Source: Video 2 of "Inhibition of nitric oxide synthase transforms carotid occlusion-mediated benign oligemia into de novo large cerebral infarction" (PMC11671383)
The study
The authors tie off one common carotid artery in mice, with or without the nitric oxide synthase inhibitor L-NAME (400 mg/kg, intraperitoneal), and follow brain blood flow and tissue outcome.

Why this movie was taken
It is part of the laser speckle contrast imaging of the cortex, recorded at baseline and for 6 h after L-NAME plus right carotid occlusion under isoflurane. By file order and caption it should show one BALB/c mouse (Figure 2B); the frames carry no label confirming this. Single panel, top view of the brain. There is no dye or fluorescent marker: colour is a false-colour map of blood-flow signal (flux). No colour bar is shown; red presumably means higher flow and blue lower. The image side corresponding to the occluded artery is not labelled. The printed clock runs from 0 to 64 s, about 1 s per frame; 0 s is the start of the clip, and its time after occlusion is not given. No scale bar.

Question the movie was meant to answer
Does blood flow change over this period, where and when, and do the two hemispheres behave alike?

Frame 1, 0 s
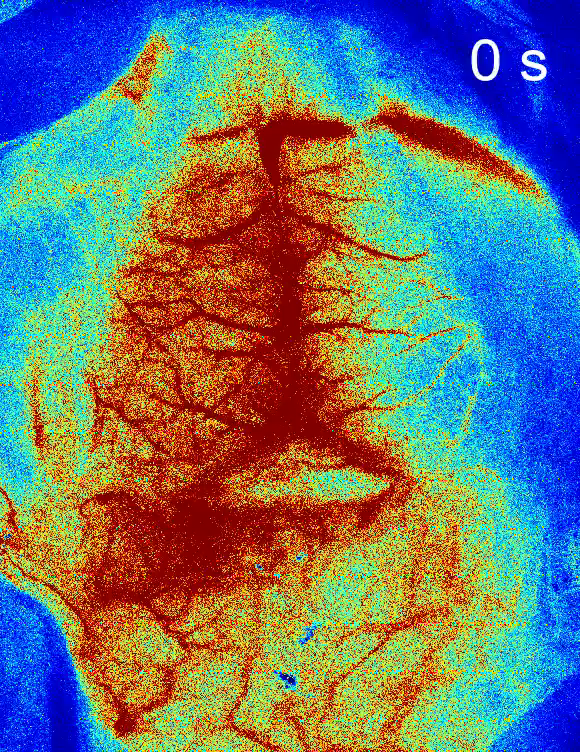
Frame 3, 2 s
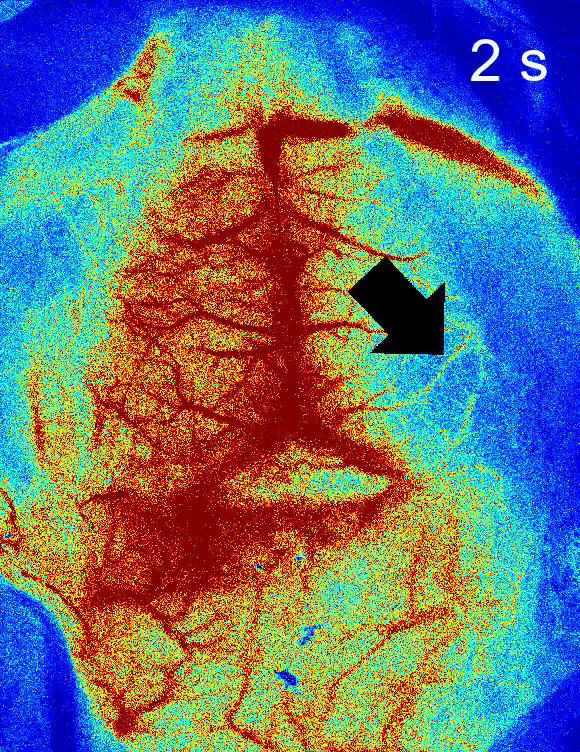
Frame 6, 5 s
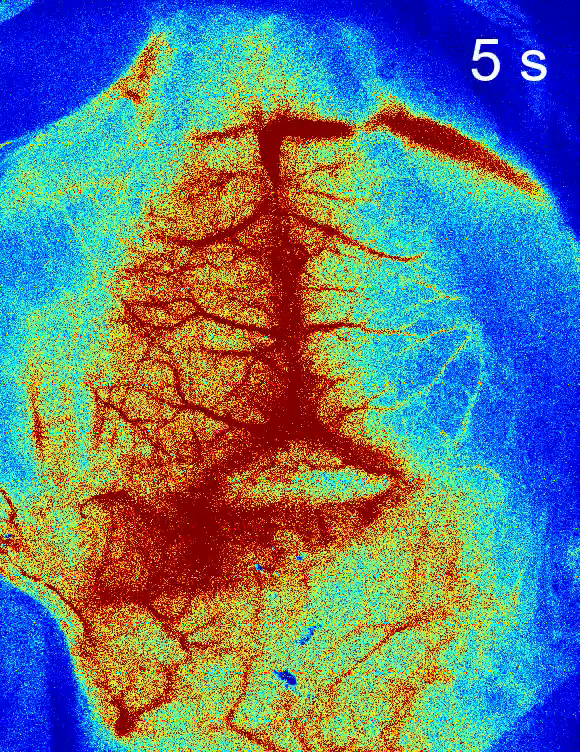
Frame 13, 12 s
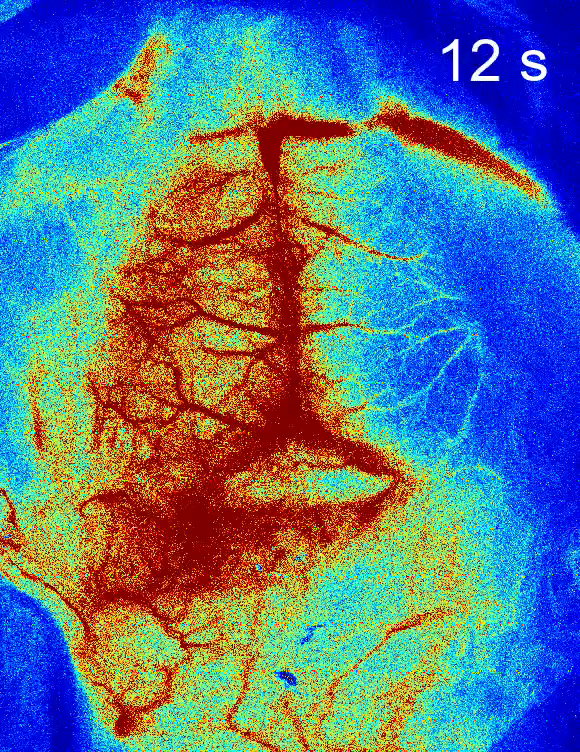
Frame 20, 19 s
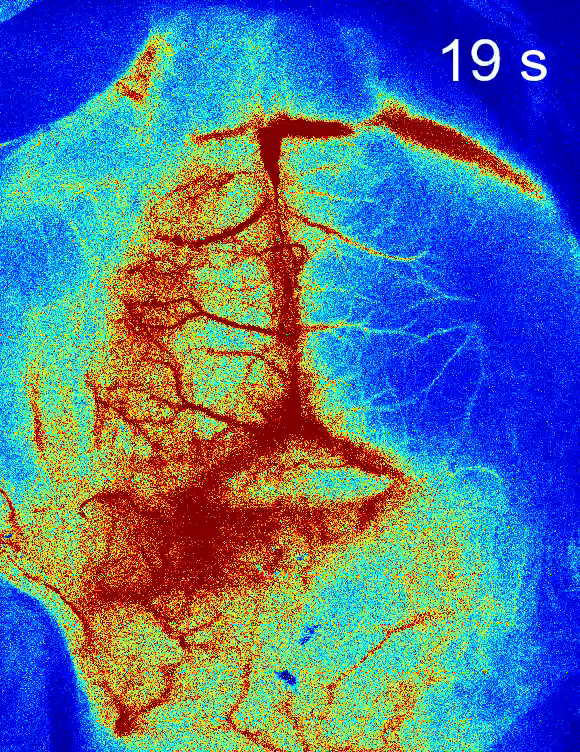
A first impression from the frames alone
An event labelled transient spreading ischaemia shows no clear spread. Seen: the low-flux contour moves medially, but lateral, mid and medial cortex dim together and refill together; the contour follows a gradient already present at 0 s. Established: depolarization waves travel at a few millimetres per minute and should leave regional delays. Inference: some events classed as transient spreading ischaemia may be passive collateral failures during a fall in shared inflow, which would matter for how such events are counted. Flux cannot show depolarization, so a wave elsewhere or earlier is not excluded.

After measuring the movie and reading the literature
A "spreading" blood-flow loss that does not spread
In one of three example events that the paper calls a spreading loss of brain blood flow, the weak side and the inner strip of the healthy side dim and refill together within about a second or two, whereas in the other two a dark front really travels; the cause was not tested.

The cause comes first because it is untested: no pressure, electrical or vessel-tone record exists for this mouse. What can be tested is whether the flow loss travels, and in this event it does not. That is 1 of the 3 speckle events shown as movies.

The clip contains two dips, with troughs at 20 and about 44 s. In each, lateral, mid and medial cortex of the weak side cross half-fall within about 1 s of one another, and refill within about 1-2 s. The low-flow edge moves inward only because a colour threshold slides down a gradient present from the start.

The same measure sees spread when it is there. Video S1 gives rings over about 18 s, and Video S3 an ordered sequence over about 34 s, at roughly 7 and 3 mm/min (approximate scale). Imposing those speeds on this movie would have given spreads of 20-48 s. The clock matches Fig 2B.

The inner strip of the healthy hemisphere follows within 0.2 s in either half of the clip. This needs care: its half-fall is late in the first dip, when up to 46% of its pixels are saturated, and matches only in the second. The lag test also gives some short lags in the control movies, so the half-time maps carry the argument. A faint outward order, under a second per 100 pixels, remains.

The pattern points upstream, to arteries shared by both medial territories; that is inference. Systemic hypotension is not favoured: scalp lacks the dips, and in five other mice all six regions dipped without a pressure change, although at one-minute resolution. Slow arterial tone under NOS blockade is a fair rival; published L-NAME oscillations are faster. An earlier or deeper depolarization is not excluded.

The paper shows the event and plots contralateral dips, but only at one-minute steps, and I found no latency criterion. It says foci "usually" expanded.

The distinction is known: PMC9259535 separated propagating from passive simultaneous flow loss in rats, with the cause measured. What is new is one spontaneous example in this model carrying the spreading label. Nothing here says how many of the paper's other events are like it. Latency maps of all events, with pressure and two-site DC recording, would tell.

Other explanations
1. Travelling spreading ischaemia at a few mm/min during the clip. Against: predicts 20-48 s spread, observed about 1-2 s; S1 and S3 show what it looks like. For: authors' label and arrows. About 3%.
2. Depolarization that began before the clip, elsewhere or in depth, with constriction of a large artery driving the flow. Flux cannot exclude it. Two quick dips and left medial synchrony make it less natural. About 20%.
3. Slow arterial tone oscillation under NOS blockade. L-NAME flow oscillations are published at about 0.15 Hz (rat) and 0.2 Hz (awake mouse). Here two troughs lie about 23 s apart (about 0.04 Hz), several times slower, and only two are seen. About 25%, overlapping the best explanation.
4. Display, illumination or movement. Against: scalp does not follow, shifts at most 0.6 px. For: posterior pulses are three times larger here than in S1 or S3 and there are whole-field steps; these explain steps, not the dips. About 3%.
5. Clock not real seconds. Against: Fig 2B times match; the error would have to exceed tenfold. About 1%.

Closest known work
Nearest: PMC9259535 (opened). Rat two-vessel occlusion with electrodes, pressure and laser speckle. It already separates propagating spreading ischaemia from a passive, field-wide simultaneous flow fall that follows a pressure drop. Same: the distinction and the simultaneous transient. Differs: anoxia-induced, bilateral, cause measured. Left as new here: one spontaneous example under unilateral occlusion plus L-NAME, published under the label SI, cause unmeasured.
PMC10815552 (opened): speckle imaging after unilateral carotid occlusion in L-NAME mice; delayed ipsilateral recovery, contralateral reduction, shared anterior cerebral supply noted. Differs: the response to ligation itself.
PMC3013104, PMC10423917 (opened): L-NAME flow oscillations, faster and without carotid occlusion.
PMC11671383 (source, opened).

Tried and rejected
A half-fall map over the whole 0-44 s was dropped as the main measure because two dips and the arrow distort it. SVD (0.85, 0.83, 0.87) and a single-driver isotonic fit (R2 0.997 here, 0.998 in S1) do not discriminate. A 15th-percentile estimator worked medially but hit the blue floor laterally. The claim that the left medial strip stays quiet in S1, as a contrast, was rejected: it is saturated there (251 to 248). The S1 lag test is partly uninformative (short lags in medial and lateral regions), so half-times carry the argument. Left lateral cortex as a quiet control was downgraded for saturation. A search for the mouse supply-demand "hot zone" paper did not return it, so it is not used.

